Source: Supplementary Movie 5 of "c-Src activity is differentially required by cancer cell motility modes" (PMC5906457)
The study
The authors use A375 cells, a human melanoma line carrying the BRAF V600E mutation, to ask how the activity of the tyrosine kinase c-Src bears on the different ways cancer cells move. They film cells on adhesive and non-adhesive surfaces, in collagen and under confinement, while changing Src activity with drugs or by expressing Src variants.

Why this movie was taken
It shows a cell expressing normal (wild-type) c-Src on uncoated glass, that is, without the fibronectin coating used for adherent cells. No drug is mentioned. It is a spinning disk confocal time-lapse; the matching figure panel is a central optical section. Two greyscale panels show the same cell: left, labelled c-Src, is EGFP-tagged c-Src; right, labelled Paxillin, is FusionRed-tagged paxillin, a protein used as a focal adhesion marker. The printed clock runs from 0 to 600 sec over 121 frames, so about 5 s per frame. No scale bar is visible in the frames checked.

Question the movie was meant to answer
Where are c-Src and paxillin found in a cell on uncoated glass, and how do the cell's outline and surface behave over time?

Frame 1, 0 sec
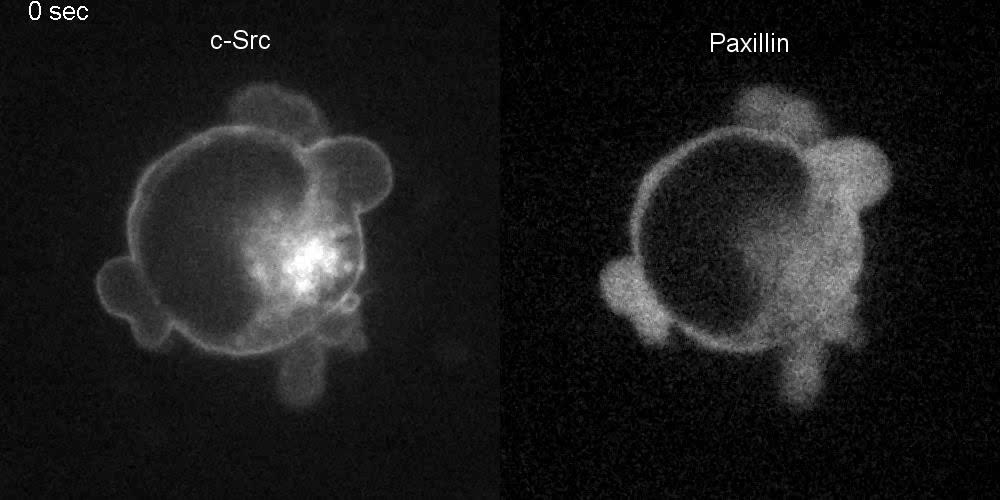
This melanoma cell has rounded up and is blebbing, the state expected when integrins find little fibronectin to grip. In spread cells, integrin clusters recruit paxillin into focal adhesions, where Src phosphorylates it and helps adhesions turn over. Without that anchorage, BRAF-mutant melanoma cells can fall back on actomyosin contractility: cortical tension raises internal pressure, the membrane detaches from or breaks through the cortex, and cytoplasm pushes out a bleb until actin and myosin reassemble beneath it and pull it back. The experiment asks where wild-type c-Src and paxillin sit in this mode, and how the surface behaves.

Here several rounded blebs surround the body. c-Src lines the plasma membrane of both body and blebs, as expected for a protein anchored by its myristoylated N-terminus, and a second, brighter pool clusters beside the nucleus, probably on recycling endosomes, where tagged Src gathers in other cells (PMC5524651). Paxillin instead fills the cytoplasm and bleb interiors, with no adhesion-like plaques in this optical section; a central section could miss contacts at the glass. Paxillin is strongly excluded from the big, off-centre nucleus, which squeezes paxillin-containing cytoplasm into a thin rim on one side. c-Src is about as dim inside the blebs as over the nucleus, so its weak signal there mostly shows that little c-Src is soluble. One frame cannot tell which blebs are growing or retracting.

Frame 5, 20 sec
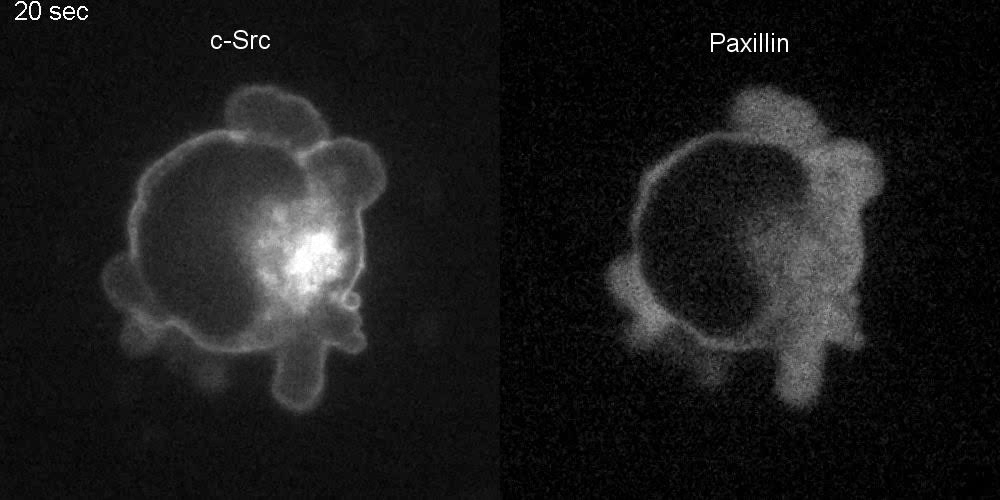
Different parts of the surface are now at different stages of the bleb cycle, so the cell is actively contractile and pressurised. The large bleb beside the cytoplasm-rich side and the one on the opposite flank draw in slightly, probably because actomyosin is reassembling under their membranes. Meanwhile faint new bulges containing c-Src and paxillin appear beneath the nuclear side from about 10 to 15 seconds. Their blur suggests they lie mostly outside the optical section, so they could be new blebs or existing ones swinging into view. The same caution applies to the top and bottom blebs, whose c-Src outlines sharpen as they fill out a little.

Beside the nucleus the body contour becomes slightly flatter and more angular, consistent with uneven cortical tension. c-Src stays on the membrane and in the shifting perinuclear cluster. Paxillin remains diffuse and enters the bulges with the cytoplasm; its overall dimming is probably bleaching rather than loss of protein.

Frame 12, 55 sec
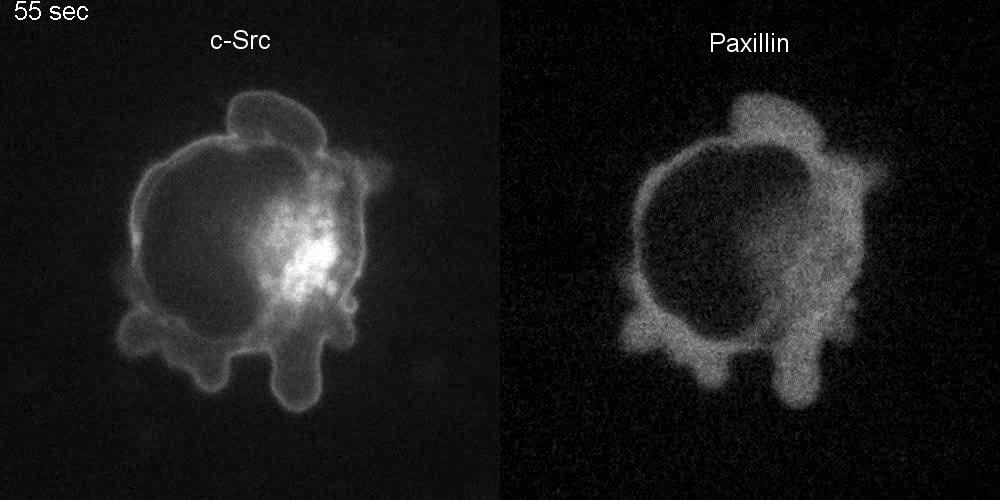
The cell resorbs some blebs while filling others, redistributing cytoplasm without moving off as a whole. The large bleb on the cytoplasm-rich side shrinks steadily from about 30 seconds and has merged into the body by 45 to 50, probably as actomyosin rebuilt beneath its membrane pulls it in. c-Src-bearing membranes, probably endosomes, reach that region as it flattens. A blurred bulge then appears just outside it, perhaps a new bleb mostly out of the optical section.

On the opposite flank, the bleb beside the nucleus fades and shrinks, while the faint bulges beneath the nucleus become a c-Src-outlined, paxillin-filled lobed protrusion by 40 to 45 seconds. Pressure-driven inflow would explain this, though movement into the section may contribute; the steady sharpness of the top and bottom blebs argues against a simple focus drift. Those two blebs barely change, so retraction is locally controlled. Paxillin still forms no plaques here.

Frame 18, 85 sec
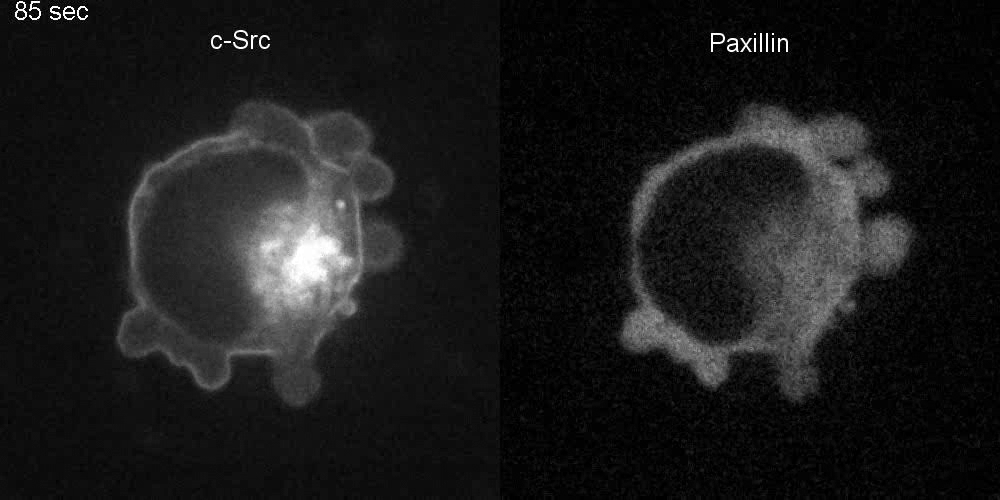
The cell shifts its blebbing to the cytoplasm-rich side, and the pace shows the asymmetry of the bleb cycle. The blurred bulge there rounds up by about 65 to 70 seconds, confirming it as a bleb. A second appears between it and the top bleb at 70 seconds, and a third farther along the flank arrives between 80 and 85, nearly full-sized within one frame interval. Such speed fits pressure-driven inflow through locally weakened membrane-cortex attachment, and paxillin fills each bleb with the cytoplasm.

The top bleb meanwhile shrinks over some 20 seconds, and the bottom one shortens and blurs, consistent with slower pulling by a rebuilt actomyosin cortex. The smaller lobes beneath the nucleus persist.

A bright c-Src line still crosses the bases of the new blebs. Their necks probably lie above or below this section, leaving body membrane in focus, though c-Src retained at the old cortex is possible. Paxillin still shows no plaques.

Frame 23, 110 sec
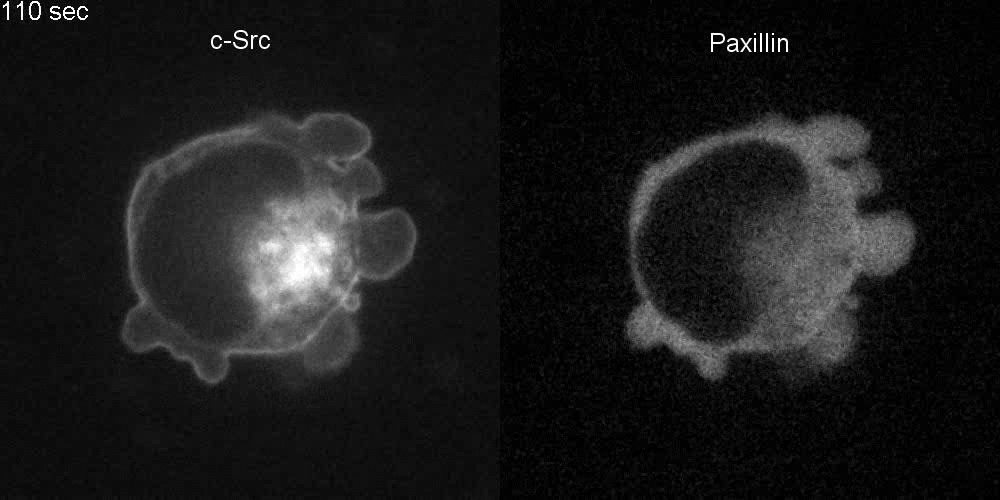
The cell fills a new bleb as older ones drain, so contractile pressure keeps finding fresh weak points around the cytoplasm-rich side. The bleb midway along that flank enlarges by about 90 seconds, gains a crisp c-Src rim, then holds its size: inflow has probably balanced against membrane tension or a rebuilding cortex. Near the bottom, the old bleb fades between 85 and 100 seconds, while a neighbour appears at 100 and is nearly full-sized by 105. Cytoplasm may be diverted from one to the other, although part of the fading could be movement out of the section. The broad top bleb has largely subsided, and the small one beside it begins to shrink.

The c-Src line across the flank bleb's base breaks into dots by 105 to 110 seconds, and paxillin is continuous through the neck. That fits either an opening neck entering the section or loss of c-Src left at the old cortex. A short paxillin rod shows briefly near the middle of the c-Src cluster at 95 to 105 seconds, possibly at the centrosome. Paxillin forms no peripheral plaques, and the nucleus-side lobes change little.

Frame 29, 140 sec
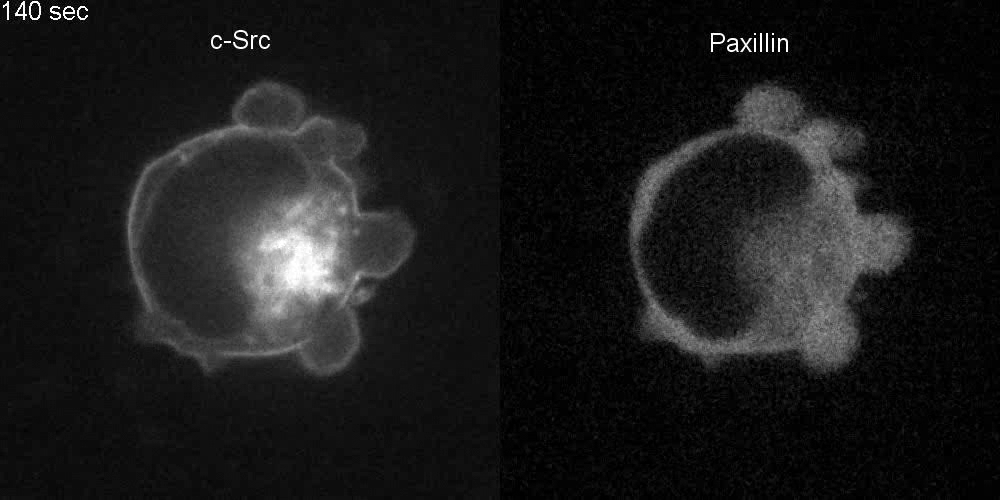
The cell opens a bleb over the thin cytoplasmic rim covering the nucleus while it slowly withdraws older ones, so blebbing is not confined to the cytoplasm-rich side. The new bleb is absent at 135 seconds and large and paxillin-filled at 140, again fast enough for pressure-driven inflow. By contrast, the nucleus-side lobes shrink over about 25 seconds to low bumps, as expected if a rebuilt actomyosin cortex is pulling them in. The small bleb between the top and flank blebs also fades, while the flank bleb largely holds its size.

The bottom bleb sharpens, and the c-Src line across its base gives way to an open, paxillin-filled neck, as at the flank bleb. The newest bleb, however, has a c-Src line at its base. In Dictyostelium blebs the membrane lifts away and the cortex stays behind as an F-actin scar that is then degraded (PMC5532237). c-Src held on such a scar could give this line, but necks shifting into the section remain possible. A c-Src spot near the flank bleb, brightest around 125 to 130 seconds, is probably a vesicle. Paxillin still forms no plaques.

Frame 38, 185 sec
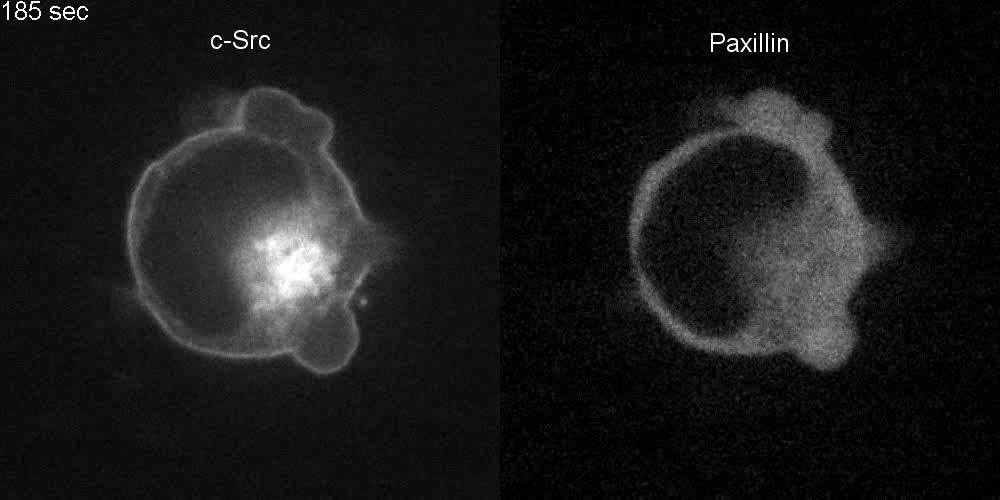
The cell is now mostly in the retraction half of its cycle, and its surface smooths as old blebs are absorbed. The flank bleb loses its crisp c-Src rim by about 160 seconds and dwindles to a tapered, paxillin-containing stub over some 40 seconds. That gradual pace fits a rebuilt actomyosin cortex, though its blur means it may also be leaving the section. The small neighbouring bleb and the nucleus-side bumps flatten too.

Pressure still finds an outlet at the newest bleb: a second lobe swells from its side between about 170 and 185 seconds, where the fading neighbour had been, perhaps where the new cortex is still weak. Its c-Src base line dims, as at earlier blebs. A hazy bulge beside it is probably an out-of-section bleb.

The perinuclear c-Src cluster becomes more compact, as if its membranes are regrouping. A tiny c-Src ring near the bottom bleb shrinks to a dot, perhaps a bleb remnant or shed vesicle. Paxillin still forms no plaques.

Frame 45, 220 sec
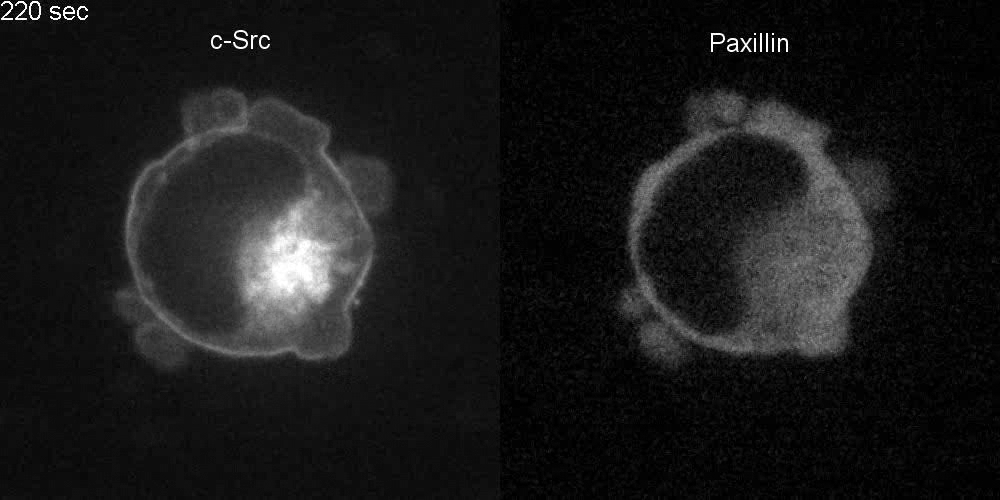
The cell goes from mostly retracting to opening a new round of blebs, so it keeps its contractile pressure as old outlets close. The flank stub is absorbed by about 210 seconds, and the bottom bleb flattens into a broad shoulder while the two-lobed top bleb subsides, all at the gradual pace expected of a rebuilt actomyosin cortex. Meanwhile a bleb appears between the top bleb and the old stub at 195 to 200 seconds. The hazy bulge near the top resolves into paxillin-filled lobes, confirming it as blebbing.

On the nuclear side, a small bulge slowly gains paxillin while a thin, straight c-Src-bearing process projects from the membrane beside it, clear from about 190 to 205 seconds. No paxillin is detectable in the process, which is probably a filopodium-like spike or a membrane tether. A larger bleb opens next to it at 215 seconds, already sizeable within one frame interval.

The new blebs are dim and blurred, with the body's c-Src line unbroken beneath them, so they probably sit largely above or below the section. The c-Src cluster sends streaks toward the smoothed flank, probably endosomes moving into the reclaimed cytoplasm. Paxillin remains diffuse.

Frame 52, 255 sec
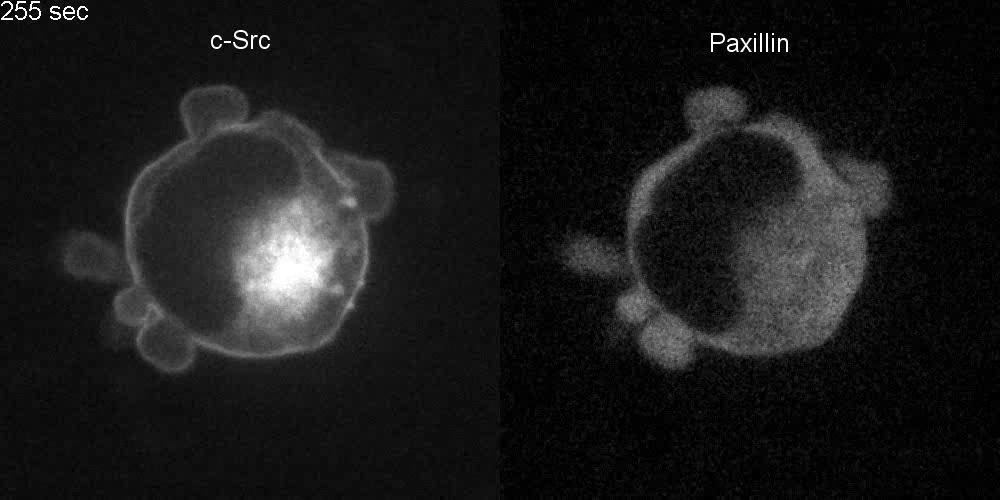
The cell moves its outlets to the nuclear side while closing the last one near the bottom, so contractile pressure persists without making the cell travel. A bleb beside the nucleus is barely visible at 230 seconds and reaches far out at 235, a one-frame jump that fits pressure-driven inflow; it elongates by 245, then nearly holds its length. It looks almost detached, but paxillin bridges most of the gap, so its neck probably lies largely outside the section. Over the same interval, the old bottom shoulder and the broad top bleb flatten slowly, as expected with actomyosin-driven retraction.

The two small lobes at the top become one wider bleb, and the two blebs beneath the nucleus gain sharper c-Src rims, probably by filling or moving into the section. At the upper flank bleb, the continuous c-Src base line gives way to bright spots, which could be membrane remnants or vesicles. The thin cortex over the nucleus flattens beside the top bleb, suggesting uneven tension. A small paxillin spot, clear at 240 seconds, appears near the middle of the c-Src cluster. Peripheral plaques remain absent.

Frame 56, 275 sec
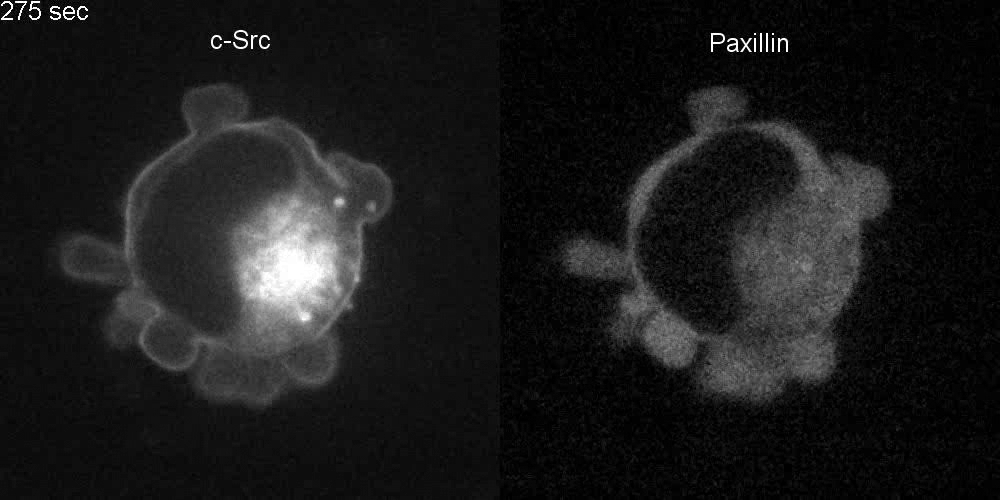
The cell ruptures or detaches its cortex at and beside the place where the old bottom shoulder had just been absorbed, so a recently rebuilt region may be a weak point under pressure. The contour there is still smooth at 265 seconds. Two blebs appear by 270, and the dimmer one broadens into a lobed protrusion by 275, filling with paxillin-containing cytoplasm. The adjacent flank draws in slightly, as expected if contraction drives that outflow. The c-Src line crossing the new bases quickly fades, which again fits either clearance of c-Src at the old cortex or necks entering the section.

At the upper flank bleb the neck now looks open, and a c-Src spot, probably a vesicle, lies inside. The elongated nuclear-side bleb sharpens and visibly joins the body, supporting the earlier view that it never detached.

The small paxillin spot within the c-Src cluster persists from the previous interval. It may mark the centrosome, where phosphorylated paxillin has been found in airway smooth muscle cells (PMC6525254). Bleed-through is unlikely, because bright c-Src spots elsewhere have no paxillin counterpart. No peripheral plaques form.

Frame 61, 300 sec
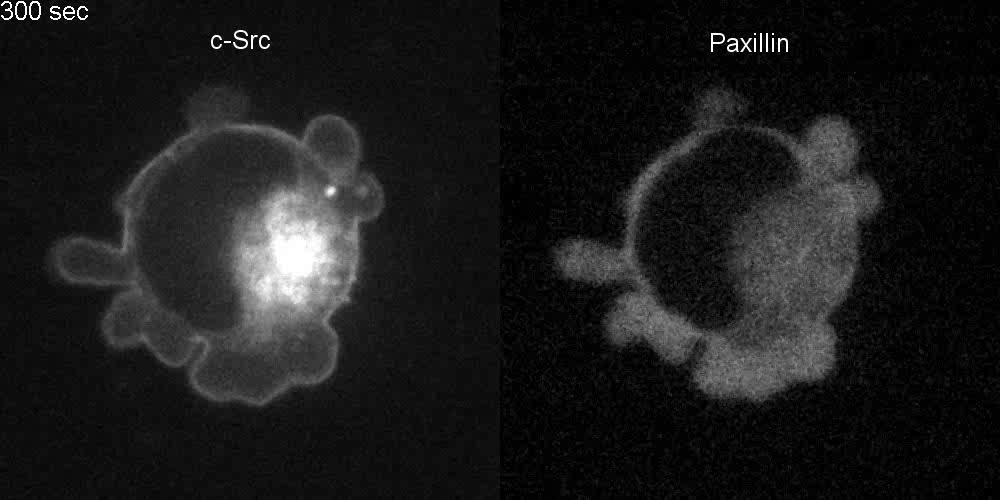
The cell opens a fresh outlet beside the shrinking upper flank bleb, while its two newest bottom blebs join into one broad protrusion. At 295 seconds only a paxillin haze marks the new site; by 300 a large, c-Src-rimmed bleb stands there, again fast enough for pressure-driven inflow. The cytoplasmic rim over the adjacent part of the nucleus thins at the same time, so nearby cytoplasm probably feeds the bleb, though a small nuclear shift could contribute.

At the bottom, the c-Src lines across the bases and between the lobes are lost over about 20 seconds, leaving a continuous outer rim and a wide paxillin-filled opening. This fits clearance of old cortical membrane or shared necks coming into the section. The top bleb gradually dims and blurs, through retraction or movement out of focus, while the elongated nuclear-side bleb persists.

The central paxillin spot becomes indistinct by 295 seconds, so its link to the centrosome remains uncertain. Paxillin still forms no peripheral plaques.

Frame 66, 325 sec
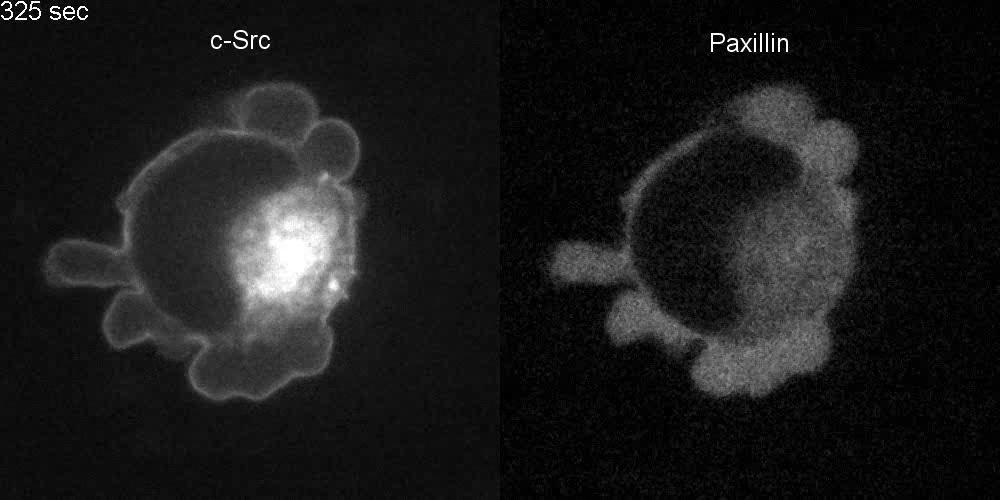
The cell opens another outlet over the nucleus, right beside the bleb formed at 300 seconds, while slowly drawing in neighbours, so its recent outlets cluster along this stretch of surface. The new bleb is absent at 305 seconds and already large at 310, then gains a sharper c-Src rim as it fills or moves into the section. The thin paxillin-containing rim beneath it had already thinned as its neighbour opened and loses little more now, so the cytoplasm filling this bleb may come from farther away or from another depth. The c-Src line at its base persists.

The small upper flank bleb shrinks to a faint stub over about 20 seconds, consistent with actomyosin-driven retraction, and the inner lobe beneath the nucleus dims and shrinks. The old top bleb fades, perhaps partly out of section. The elongated and bottom protrusions largely persist.

A c-Src spot brightens near the lower flank from 315 seconds, probably a vesicle. The central paxillin spot returns at 305 to 310, then weakens, suggesting a real structure drifting through focus. No peripheral plaques form.

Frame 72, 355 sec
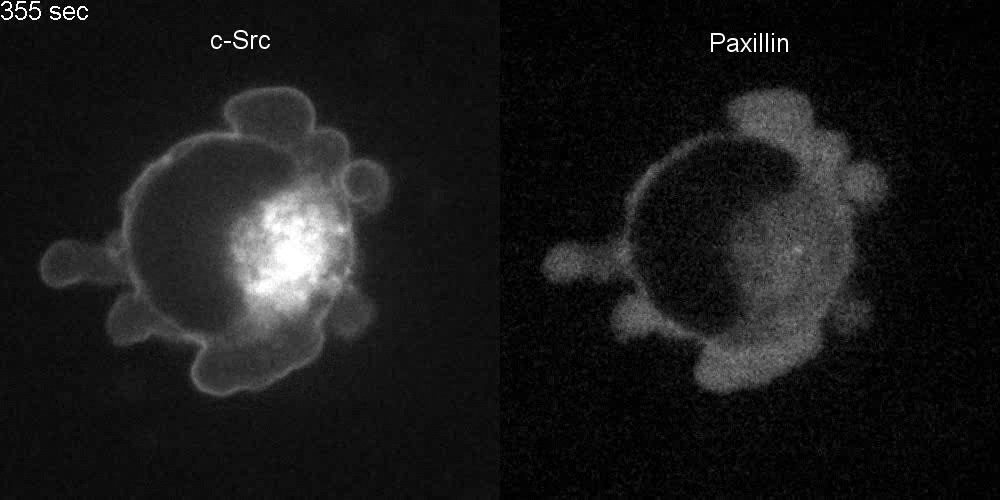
The cell vents pressure again through the cytoplasm-rich side while drawing in the neighbouring bleb formed at 300 seconds. That older bleb shrinks gradually to a low lobe by 350 to 355, as expected if a rebuilt actomyosin cortex pulls it in. Just below it, a new bleb is a paxillin haze at 345 and a distinct c-Src ring by 350. Some cytoplasm may pass from one to the other, but the closed-looking ring suggests the new neck lies outside the section. A blurred lower-flank bleb emerges from 330 and also remains mostly out of section.

The bleb over the nucleus broadens, while the bottom protrusion smooths and shortens slightly. The elongated nuclear-side bleb narrows into a rounded tip on a dim stalk, through local constriction or part of the stalk leaving focus; paxillin still bridges it to the body.

The central paxillin spot returns around 340 and is sharp by 355, supporting a recurring structure, perhaps near the centrosome. Peripheral plaques remain absent.

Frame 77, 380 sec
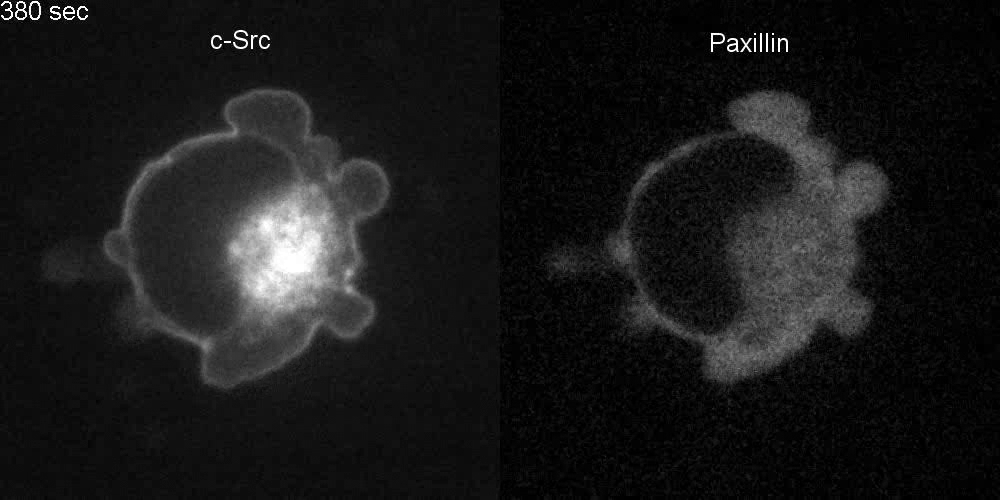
The cell keeps its cytoplasm-rich outlets open while its nuclear-side blebs leave the section, so part of this change is probably a slight roll or tilt of the weakly anchored body. The elongated bleb and its lower neighbour dim and blur steadily from about 365 seconds. The elongated one keeps its reach as it fades, unlike a bleb pulled in by actomyosin. Over the same period, the lower flank bleb gains a crisp c-Src rim and a visible connection to the body. A small bump at the elongated bleb's base also sharpens, either newly filled or coming into focus.

Some change does look contractile: the bleb formed at 300 seconds dwindles further, and the bottom protrusion shortens. The upper flank bleb enlarges between 360 and 370 seconds as its closed ring opens into a paxillin-filled neck, which supports the out-of-section neck proposed earlier, though inflow probably contributes. c-Src spots, probably vesicles or membrane remnants, persist near the lower neck. No peripheral paxillin plaques form.

